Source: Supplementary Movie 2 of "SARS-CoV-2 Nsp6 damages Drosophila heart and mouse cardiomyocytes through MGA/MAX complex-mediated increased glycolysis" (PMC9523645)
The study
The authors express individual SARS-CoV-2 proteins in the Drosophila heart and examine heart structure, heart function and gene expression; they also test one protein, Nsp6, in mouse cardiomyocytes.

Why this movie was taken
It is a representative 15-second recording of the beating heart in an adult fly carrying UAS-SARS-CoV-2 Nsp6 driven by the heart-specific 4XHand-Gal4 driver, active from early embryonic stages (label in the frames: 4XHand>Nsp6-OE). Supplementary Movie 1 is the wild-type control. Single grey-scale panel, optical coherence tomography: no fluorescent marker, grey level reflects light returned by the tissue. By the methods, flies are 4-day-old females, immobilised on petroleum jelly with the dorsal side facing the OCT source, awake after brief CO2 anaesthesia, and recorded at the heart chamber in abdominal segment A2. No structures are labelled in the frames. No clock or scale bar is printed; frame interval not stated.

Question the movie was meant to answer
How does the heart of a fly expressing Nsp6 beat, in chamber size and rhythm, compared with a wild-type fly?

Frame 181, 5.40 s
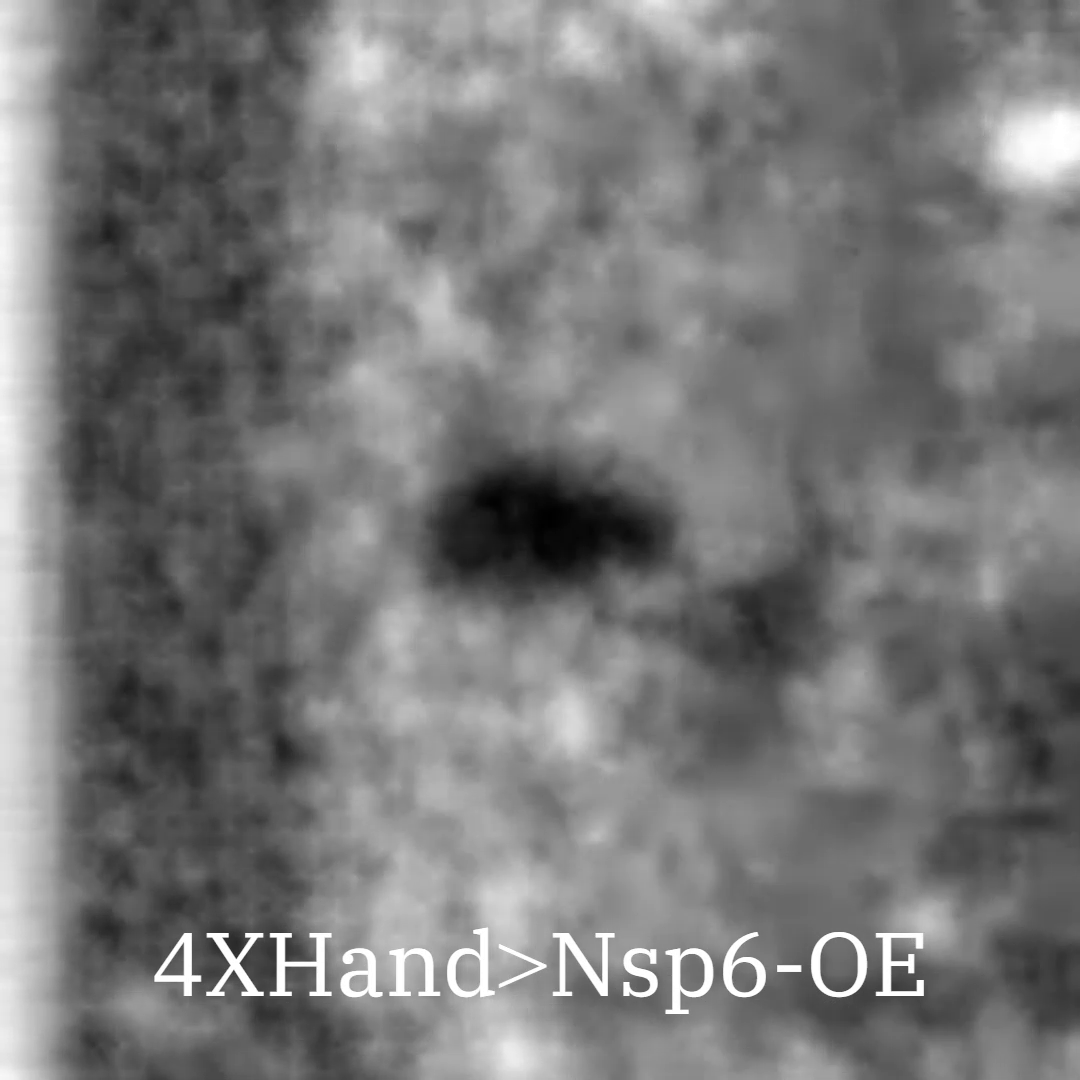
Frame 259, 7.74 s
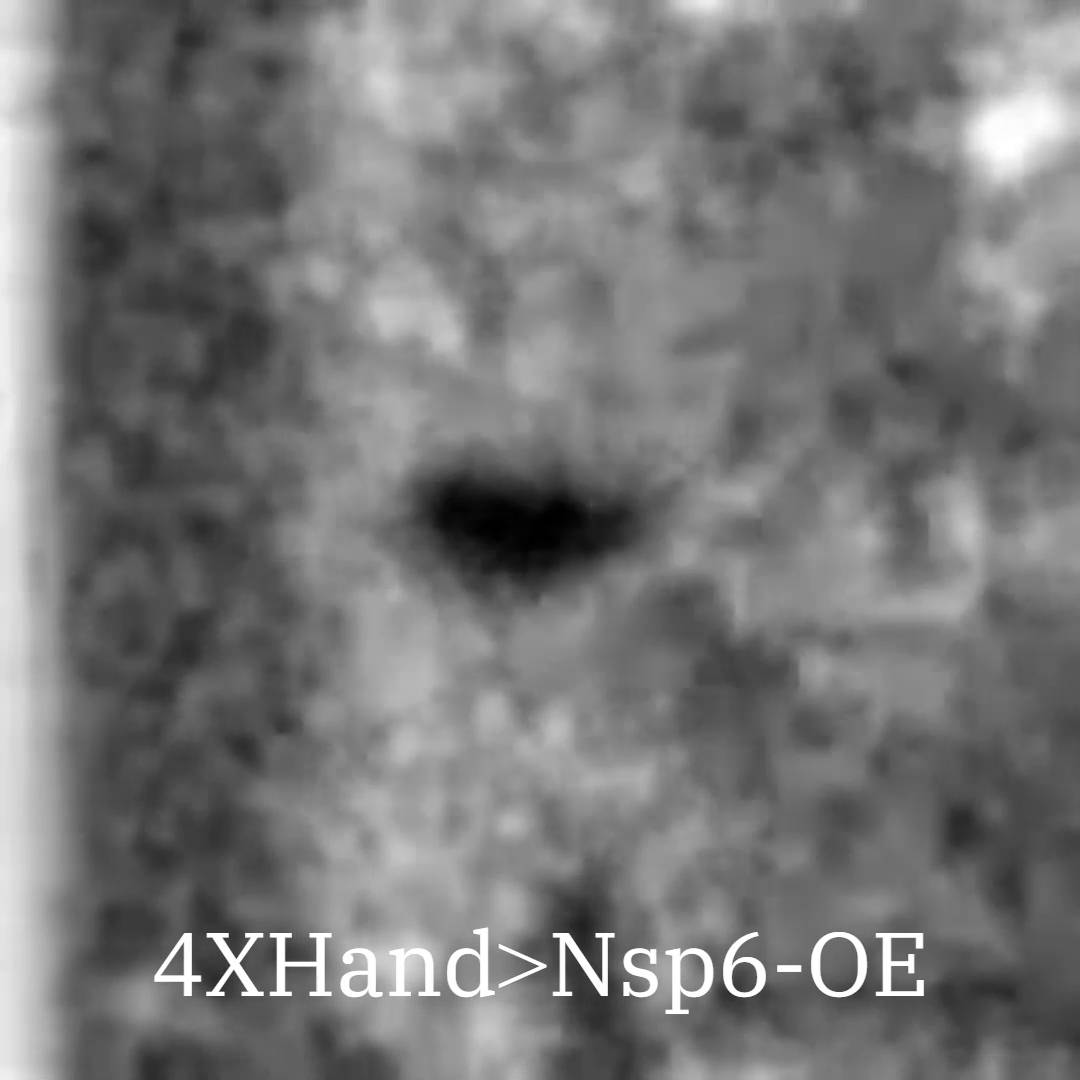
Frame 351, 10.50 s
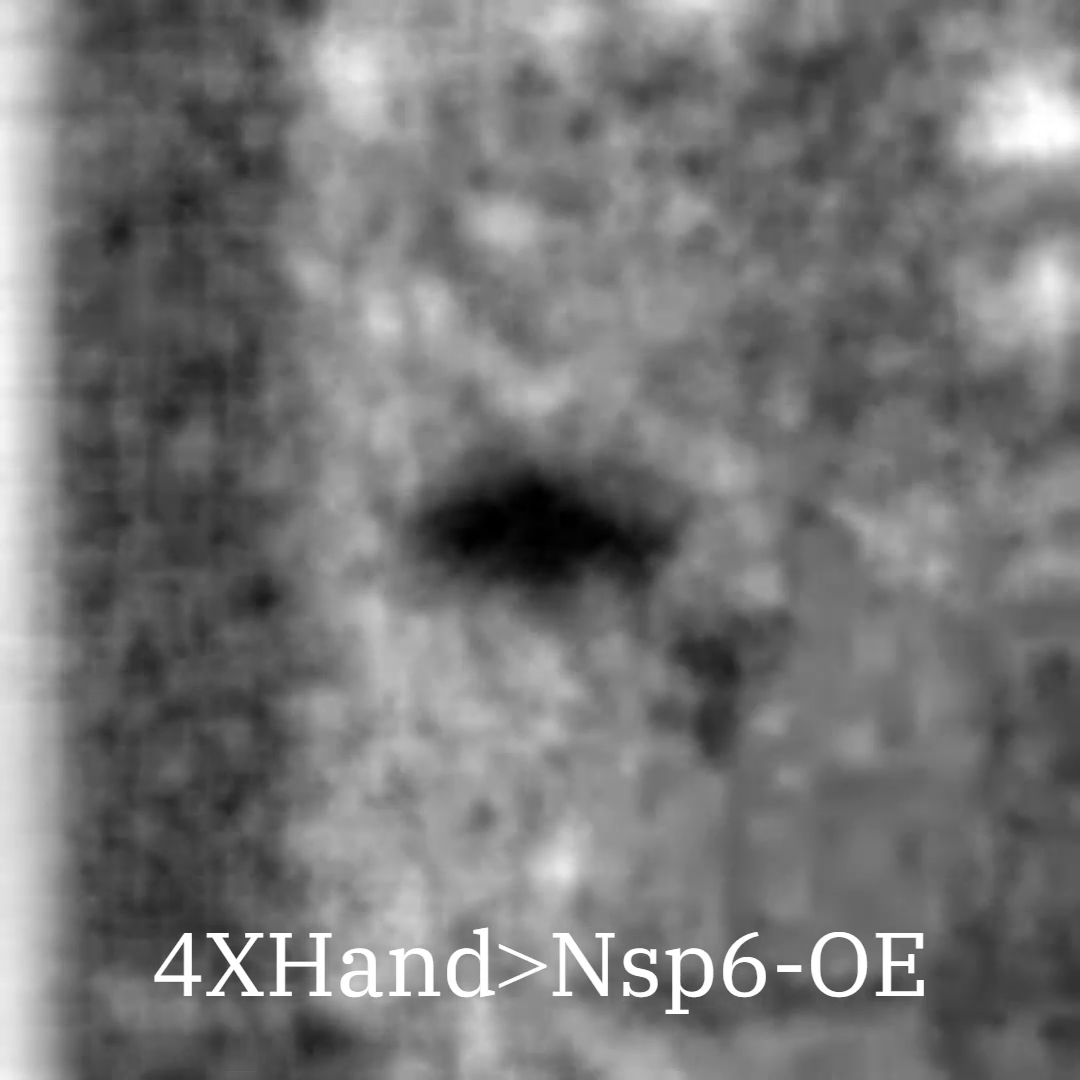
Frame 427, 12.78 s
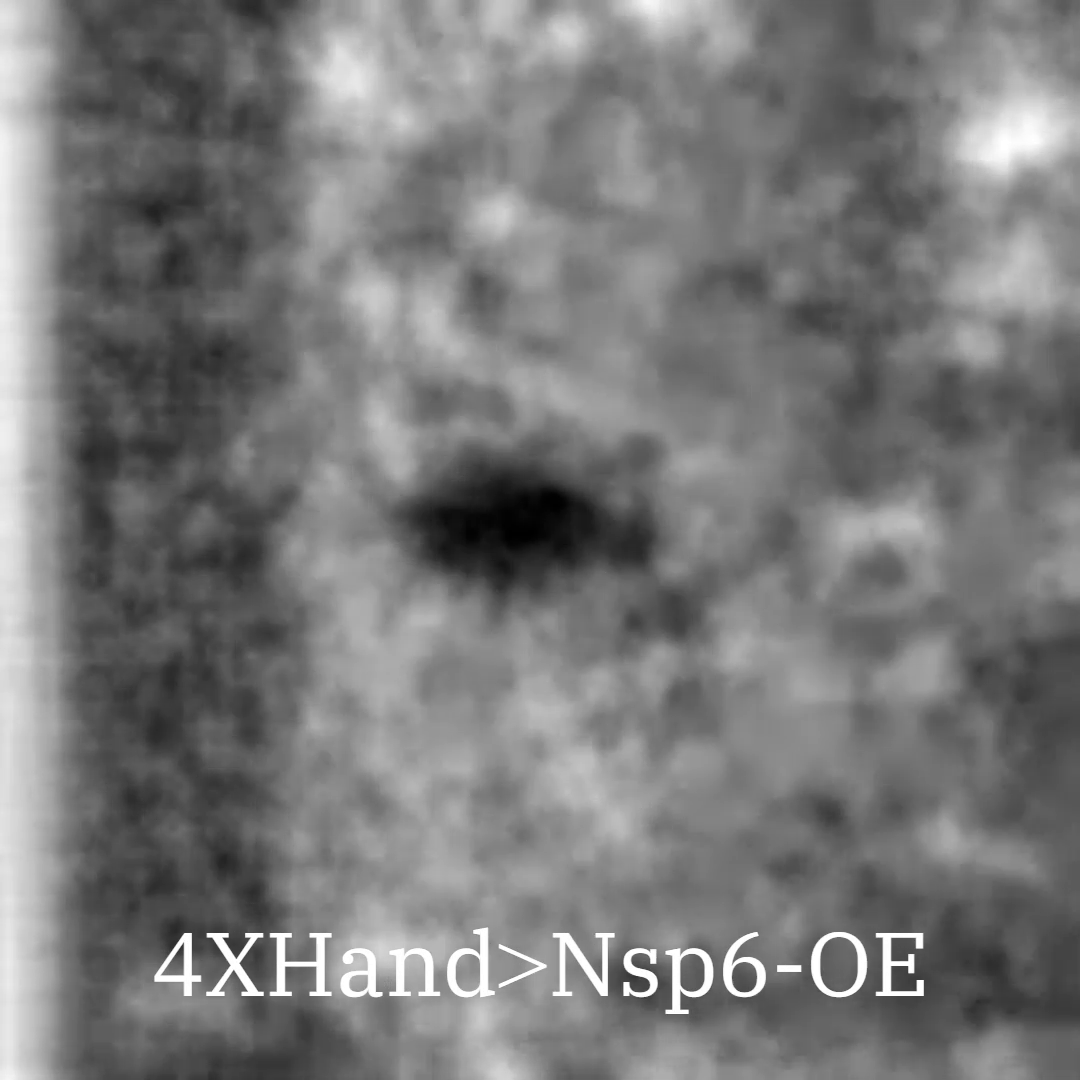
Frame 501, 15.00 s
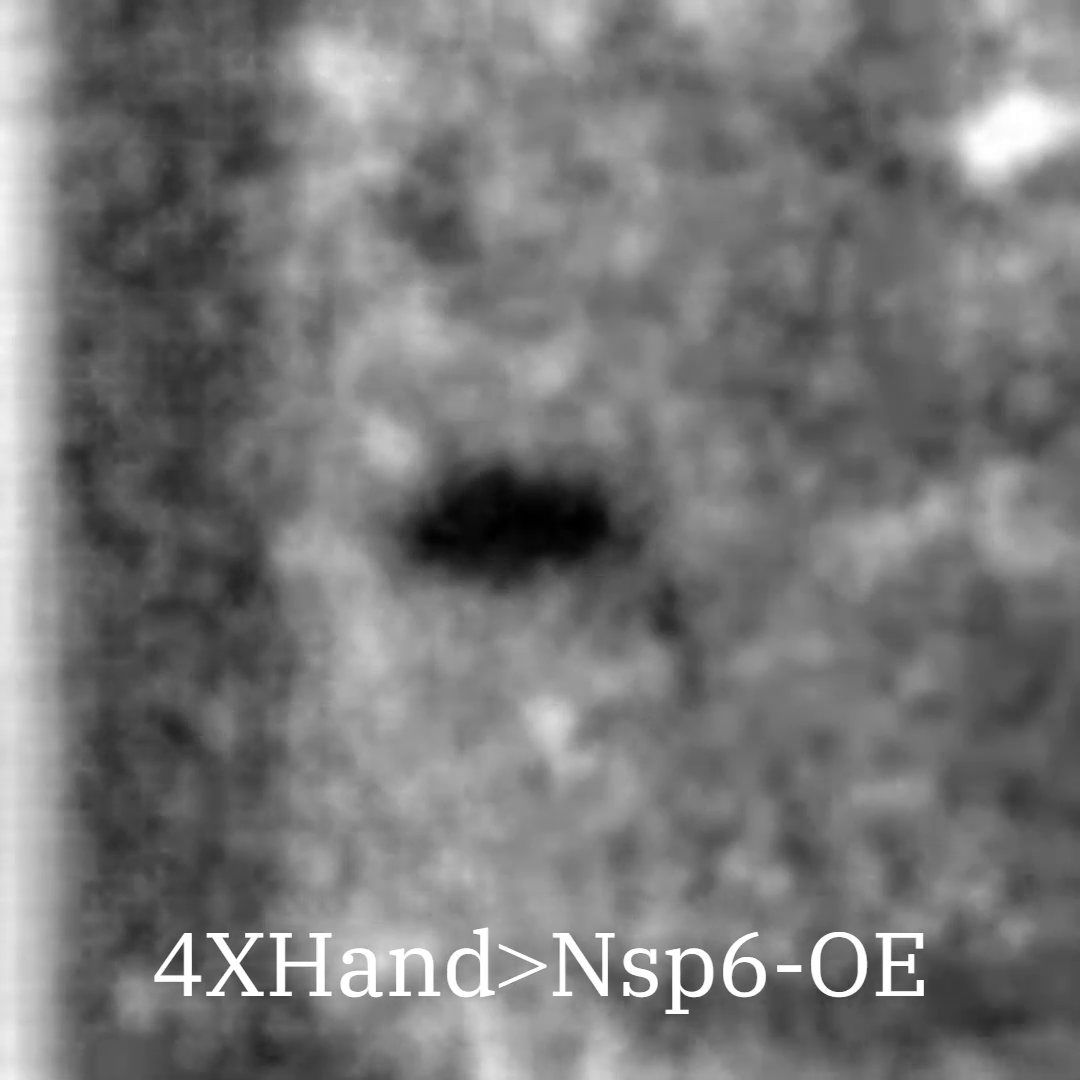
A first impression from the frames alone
The longest fillings are followed by weak contractions, the opposite of what stretch or rest would predict. Seen: after the chamber stays open for over 0.3 s near 11.3 s, the next squeeze leaves a dark, well-defined lumen of nearly half the open area (11.55 s). The long opening at 5.0-5.16 s is likewise followed by a squeeze that leaves about a third, while typical beats leave about a fifth. Established: in vertebrate heart muscle, longer filling or rest usually makes the next contraction stronger, through stretch and a fuller sarcoplasmic reticulum store. Inference: the pause and the weak squeeze could share a cause, such as a failing pacemaker drive, calcium leaking from the store during rest (plausible because Nsp6 is an ER-membrane protein, but untested here), or a switch of pacemaker end that leaves cells poorly synchronised for one beat. A larger starting volume could also simply leave more behind. Weak beats at 4.26 and 13.59 s are not known to follow long pauses, so the link is suggestive only.

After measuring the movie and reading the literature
Longer-filled heartbeats leave more blood behind
In one fly heart making the viral protein Nsp6, longer fillings tended to leave the chamber more open after the next squeeze (7 of the 8 longest), but whether the squeeze itself was weaker depends on how filling is timed, and two of the four longest fillings were followed by some of the largest squeezes.

First, what cannot be settled. The claim needs the same beat-by-beat regression in many flies of each genotype, and calcium or pacing records. Neither is available: there is one Nsp6 movie and one wild-type movie.

The fly heart is a muscular tube that fills and squeezes several times a second. The first reader saw two long openings in an Nsp6 heart, each followed by a squeeze that left much of the lumen open, and asked whether rest or stretch weakens the next beat.

The two events are there. The longest opening ends at frame 386 with half the open area remaining, against a median of a quarter; the second longest leaves 36%. The low at 386 lasts three frames, so it is not a sampling miss.

Over 47 beats, more is left behind after longer filling: 7 of the 8 longest openings exceed the median residual, rho about 0.6, robust to detrending, thresholds and removal of the weakest beats.

Whether those squeezes are weak is mixed. Against: openings ranked third and fourth were followed by two of the three largest strokes, and open time does not significantly predict stroke. For: 6 of the 8 longest had below-median strokes, 5 of them in the lowest quarter, and at equal width longer opening went with a smaller stroke. Timing filling only to the peak, which a slow squeeze cannot lengthen, reduces this to 4 of 8 and a marginal effect. My first account, a fixed stroke, is rejected: stroke rises with width, but by only 0.35-0.45 of the extra area. Partial compensation is what I keep, at about even odds; post-filling weakness remains a live rival.

The frame-386 beat carries a warning: a bright landmark makes its largest excursion of the movie across it. The heart does not shift and the next beat empties normally, so a slipped plane is not shown. The trend survives without this episode. The three weakest beats also differ: 143 and 386 closed slowly, 454 was cut short.

In the wild-type fly, 3 of 3 long openings emptied almost fully, stroke rose with open time, and compensation was 0.77-0.87. That contrast is one fly against one irregular control.

The source figures and passages I read report averages, not beat-to-beat relations. The nearest opened paper already links incomplete contraction and pauses in a mutant fly heart. What is left is a beat-by-beat link in one animal, worth checking in the ten flies per genotype already recorded. Nsp6, calcium leak and pacemaker failure are untested as causes.

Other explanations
1. Real weakening after long filling, the reader's idea: about 25% (raised from 15%). For: 5 of 8 longest openings had lowest-quarter strokes (0.5 threshold); negative effect at equal open area; opposite sign in the wild-type fly. Against: openings ranked 3 and 4 had the 2nd and 3rd largest strokes; 4 of 8 below median by time to peak; effect halves without beats 143, 386 and 454. No calcium or electrical signal.

2. Body movement at the frame-386 beat: about 35% as contributor to that beat, low for the trend. For: a bright landmark makes its largest excursion of the movie in frames about 365-395; residual is weakly related to within-beat landmark shift over all beats (0.33, p=0.025). Against: lumen position steady; next beat empties to 0.27; trend survives removal (0.67, n=43).

3. Measurement coupling: a slow squeeze lengthens open time, and shared noise links open and residual area. About 30% of the trend's size; the time-to-peak result supports it.

4. Squeeze cut short by early refilling: 1 of the 3 weakest beats (454; 1.9 frames against mean 4.3). The other 2 (143, 386) closed slowly.

5. Change of pacemaker end or wave direction: cannot tell from one cross-section.

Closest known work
Nearest: PMC3003684 (passages read). OCT of tropomyosin-mutant larvae shows failure to contract fully and more pauses, and calls fly heartbeat naturally irregular. Same: incomplete contraction plus pauses in a weak heart. Differs: larvae, not linked beat by beat.

PMC9515499 (passages read): stretched fly hearts. Controls lengthen the diastolic interval and keep fractional shortening; Piezo mutants arrest in diastole. Differs: imposed stress, no Nsp6.

PMC5362267 (passages read): intact adult fly waveforms, only occasional pauses at end-diastole. Differs: averaged measures.

PMC10500938 (passages read): Nsp6 in human heart cells gives slower, irregular calcium transients. Cells, no filling.

Left as new: only the beat-by-beat link between filling time and residual lumen, in one fly. Ocorr 2007 (KCNQ) is recalled, not opened.

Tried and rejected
- Fixed stroke whatever the filling: rejected, slope above zero.
- My earlier claim that strokes are not weaker after long filling: withdrawn as too strong.
- Undersampled minimum at 386: rejected, the low lasts three frames.
- Slow drift: rejected by detrending; circular shifts reach 0.17-0.25 against 0.56-0.64.
- Four weak beats driving the residual trend: rejected.
- Landmark motion generally: deviation unrelated (-0.05), but within-beat shift weakly related (0.33), so not fully excluded.
- Two-step squeeze stopped at a fixed stage: shoulders scattered, 337-820 apart from one at 1082.
- Carry-over to the next beat: none (0.10).
- First motion run crashed and was redone; first control detection mixed in the closed episode and was restricted.

